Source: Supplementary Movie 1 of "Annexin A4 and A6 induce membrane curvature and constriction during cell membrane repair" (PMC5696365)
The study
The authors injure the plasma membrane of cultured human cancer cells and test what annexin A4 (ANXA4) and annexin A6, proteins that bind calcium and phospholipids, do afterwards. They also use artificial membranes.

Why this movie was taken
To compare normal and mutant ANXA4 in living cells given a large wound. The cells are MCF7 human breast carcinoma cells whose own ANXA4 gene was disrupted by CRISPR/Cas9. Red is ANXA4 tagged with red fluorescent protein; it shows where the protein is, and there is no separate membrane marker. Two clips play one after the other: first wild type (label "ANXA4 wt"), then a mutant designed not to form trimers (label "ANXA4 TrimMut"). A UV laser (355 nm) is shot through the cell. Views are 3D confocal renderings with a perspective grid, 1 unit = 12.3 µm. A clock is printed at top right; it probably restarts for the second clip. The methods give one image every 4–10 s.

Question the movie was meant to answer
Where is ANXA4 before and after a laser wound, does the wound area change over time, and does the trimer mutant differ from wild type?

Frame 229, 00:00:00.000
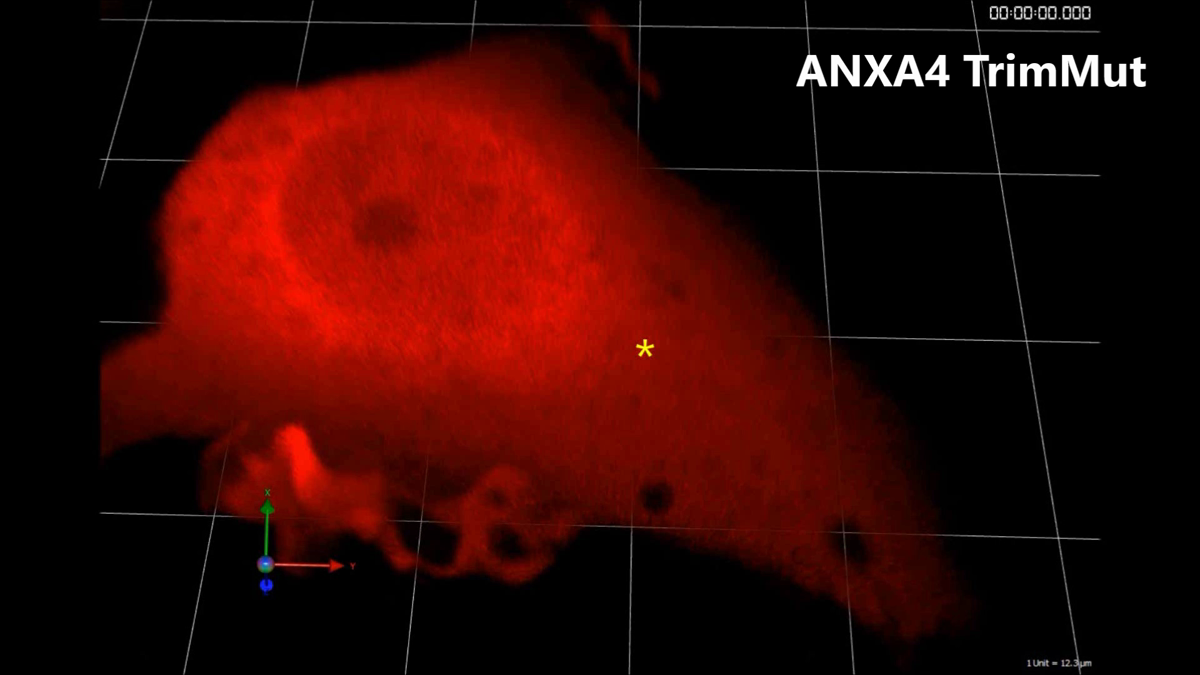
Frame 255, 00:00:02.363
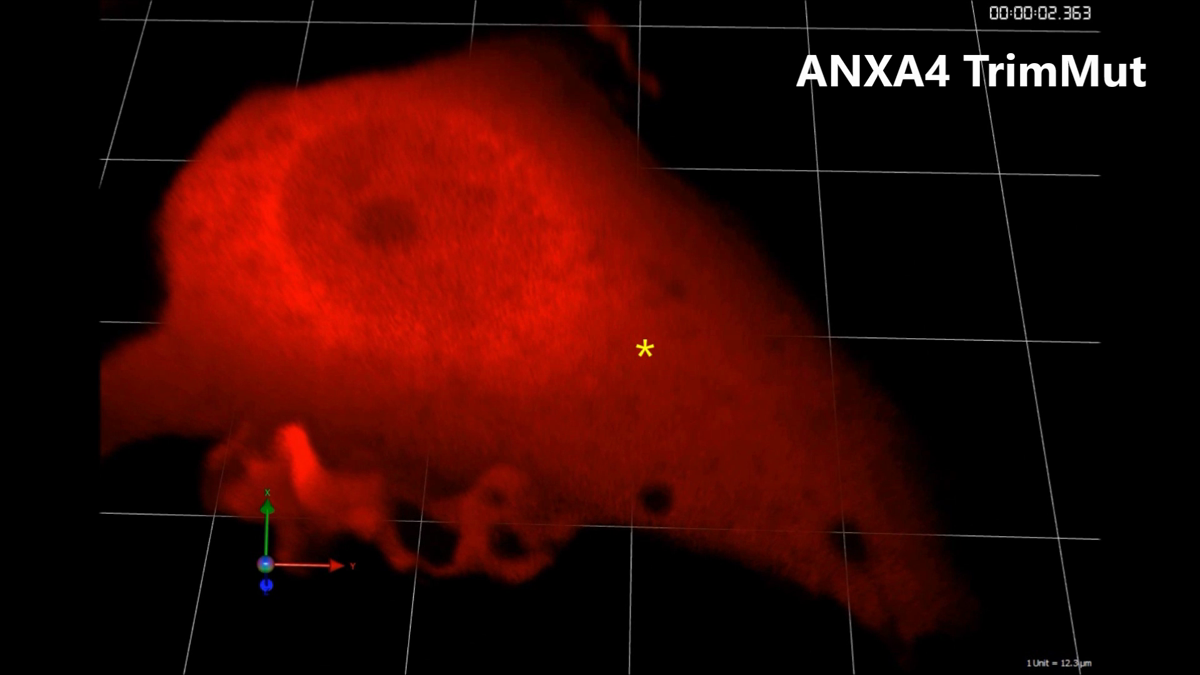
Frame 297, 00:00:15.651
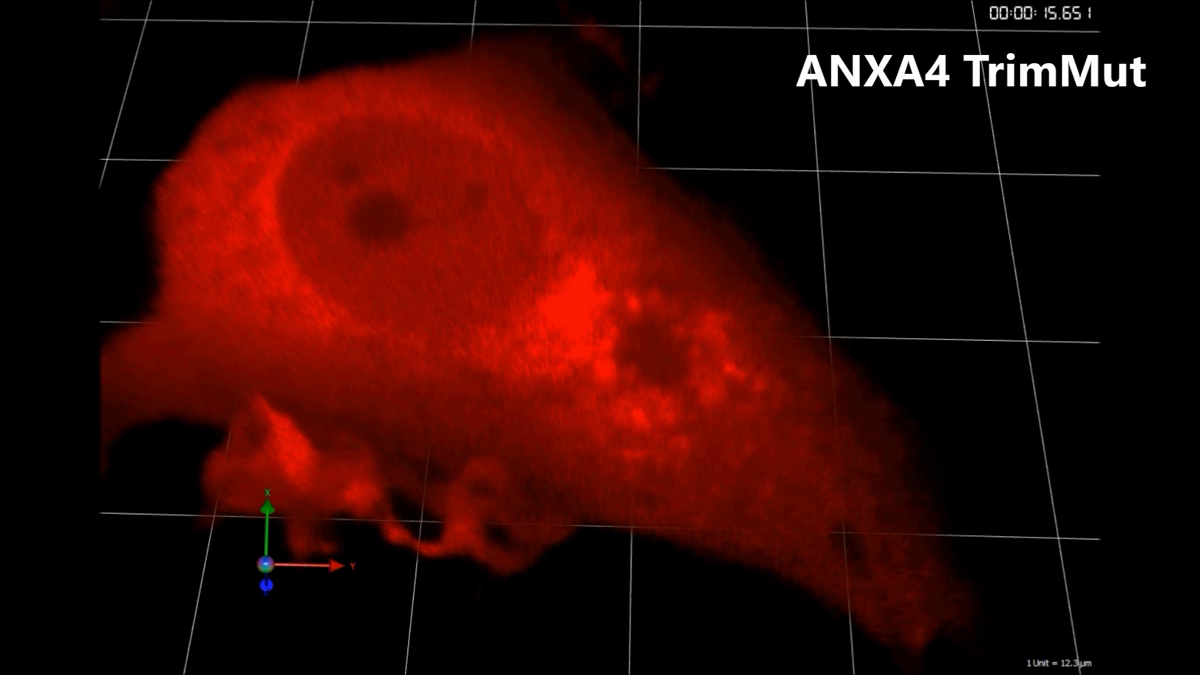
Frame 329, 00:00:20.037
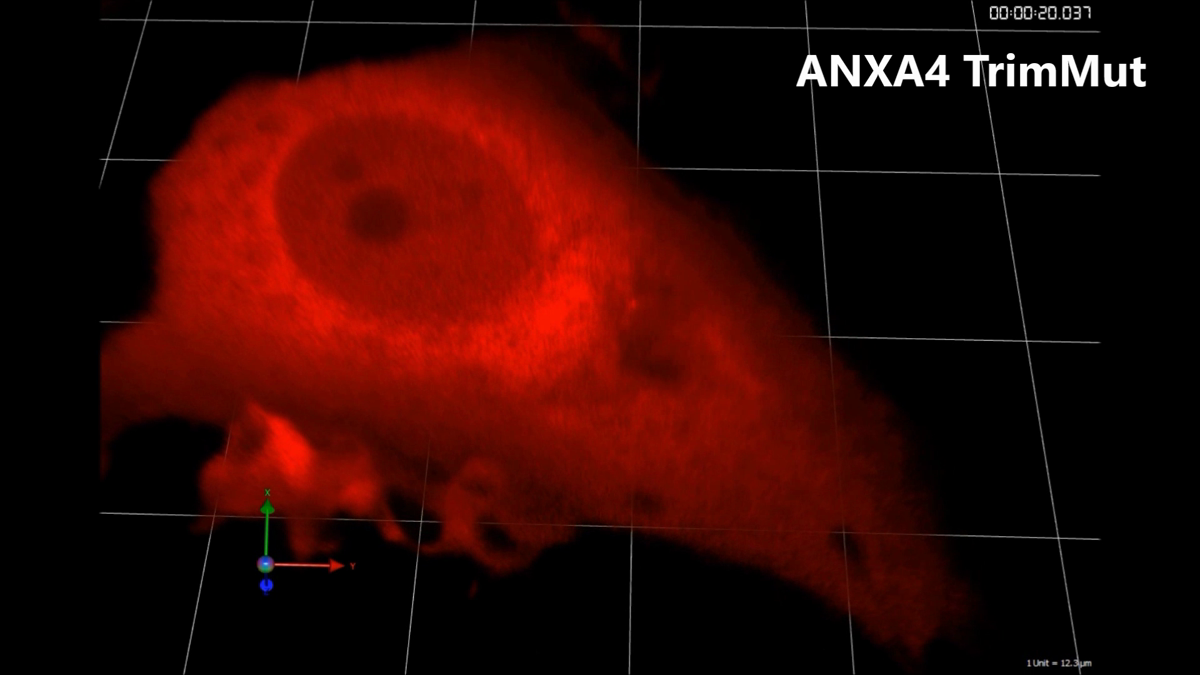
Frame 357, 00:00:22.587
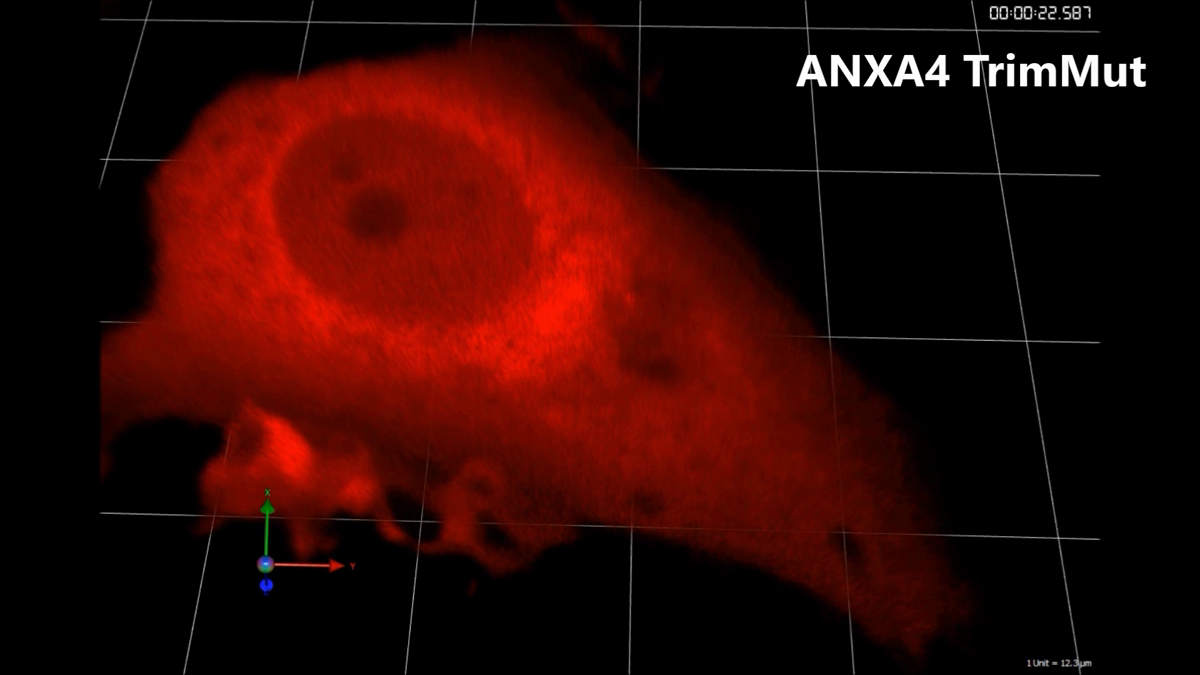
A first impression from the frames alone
Mutant ANXA4 lets go first far from the wound and last beside it, so the bound zone shrinks back onto the injury. Seen: at 13.1 s puncta extend from the wound to the tip. By 15.7 s the tip is diffuse again while clumps still surround the gap, and by 17.9 s those clumps are nearly gone. Known: ANXA4 binding to membrane depends on calcium. Inference: the shrinking zone may map a retreating calcium domain, with influx failing or ending around 13-18 s. If so, the mutant cell could have sealed while its hollow was still as dark as before, so the visible hollow would be a poor measure of sealing. It would also make wild-type clumps, which last well beyond gap filling, a sign of trimers holding on rather than of longer calcium entry. A trimer-free protein may instead detach at calcium levels that still hold wild type.

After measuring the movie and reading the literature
Mutant annexin lets go far away first
In the one wounded cell shown with trimer-deficient annexin A4, clumps of the protein vanished far from the injury about two seconds before those beside it, but the one wild-type cell in the same movie did not do this, and calcium, the suspected cause, was not imaged.

Two things count against a general claim, so they come first. The retreat is seen in 1 of 1 mutant cell, and the one wild-type cell in the same movie does not show it: by spot test its near clumps fade first, by texture all fade together. And the proposed cause, calcium, was never imaged.

Annexin A4 leaves the cytosol for membranes when calcium enters through a wound. In the mutant cell this appears as clumps from the wound to the cell tip. The observation about how they disappear is real. It rests on images at 13.1, 15.7 and 17.9 s. By 15.7 s clumps within 90 px of the wound keep 57% of their excess signal and those beyond 150 px keep 21%. Resampling by blocks, because neighbours are not independent, gives a difference of 0.35 (0.21-0.49), and moving the centre or the cut-offs does not remove it. Texture agrees. Drift, saturation and clump brightness do not explain it, nor, probably, scan timing.

The best account for this cell is a collapsing calcium domain, about 55%. Calcium-binding mutants do not translocate; the excised fragment in movie 3 stays clumped; and an ANXA6-depleted cell that later dies keeps its clumps to 25 s. All are indirect. Movie 3 itself gives no usable order of release. The wild-type cell may differ because it is more widely loaded and its gap fills, but that is untested.

That the mutant cell sealed by 18 s is not shown. Influx need only weaken, and mean dye signal in mutant cells rises to about 200 s. The hollow does stay dark while clumps vanish, which warns against reading it as an open hole. Earlier release of mutant than wild type is supported by one published trace with both proteins in one HeLa cell; the text says only that they accumulated similarly.

The source prints the retreating frames in Fig. 2f without discussing release order. Its other figures of this experiment, including Supp. Figs 2 and 4, show no second mutant cell. Inward waves of wild-type annexin A4 are published, with a calcium gradient proposed. What is left as new is one trimer-deficient cell and a testable idea: trimers may not be needed to narrow onto a wound but may lengthen the stay as calcium falls.

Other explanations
1. Inward relay of protein (unbind, rebind nearer the wound). For: waves reported for ANXA4, ANXA6, S100A11. Against: near mean red does not rise from 13.1 to 15.7 s (60-90 px 148 then 148). About 15%; overlaps with the calcium account.
2. Local wound or cytoplasm effect peculiar to this cell (e.g. denser or more damaged membrane near the wound), suggested by the absence in wild type. About 10%; untested.
3. Reversible membrane fragmentation near the wound with ANXA4 as passenger. No membrane marker; untested. About 8%.
4. Stack-scan timing over a volume of about 2 s. Against: similar gradient on thick nuclear and thin tip sides. About 7% as sole cause.
5. Uniform release with brighter near clumps outlasting. Against: amplitude-matched classes differ. About 5%.
Separate issue, mutant v wild type: Supp. Fig. 1m, one representative HeLa trace, shows TrimMut-RFP at baseline by about 35 s while wild-type GFP falls over about 45-60 s (read by eye). Different tags. The movie cannot show this: 1 cell each, different calcium load and zoom.

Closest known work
Nearest, PMC8877144 (opened): ANXA4-GFP in laser-wounded human myotubes starts about 20 um away and moves wave-like to the wound; authors propose a calcium gradient and release when calcium recovers. Same: inward narrowing and calcium logic. Differs: wild type, muscle, slower, ends in a lasting cap, driving force said to be unidentified, no trimer mutant in passages read. Left as new: one trimer-deficient cell showing far-first loss.
PMC9527316 (opened): S100A11 waves with short-lived puncta; ANXA1 back to baseline in 5-10 s, ANXA2 in 15-20 s; repeated dissociation and reassociation suggested.
PMC7409186 (opened): wave-like ANXA6, mechanism unknown.
PMC7093510 (search listing only): annexin B12 trimers; not opened.

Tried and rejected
My earlier statement that movie 3 partly repeats the effect: withdrawn, spot test inconclusive. My earlier statement that wild type releases uniformly: the spot test now says near first, texture says roughly uniform. Drift, saturation, brightness, spot clustering, cut-off and wound-centre choice do not remove the mutant gradient. A first spot test with local maxima inflated far fractions and was replaced. Far-left texture of the mutant cell had no usable signal.

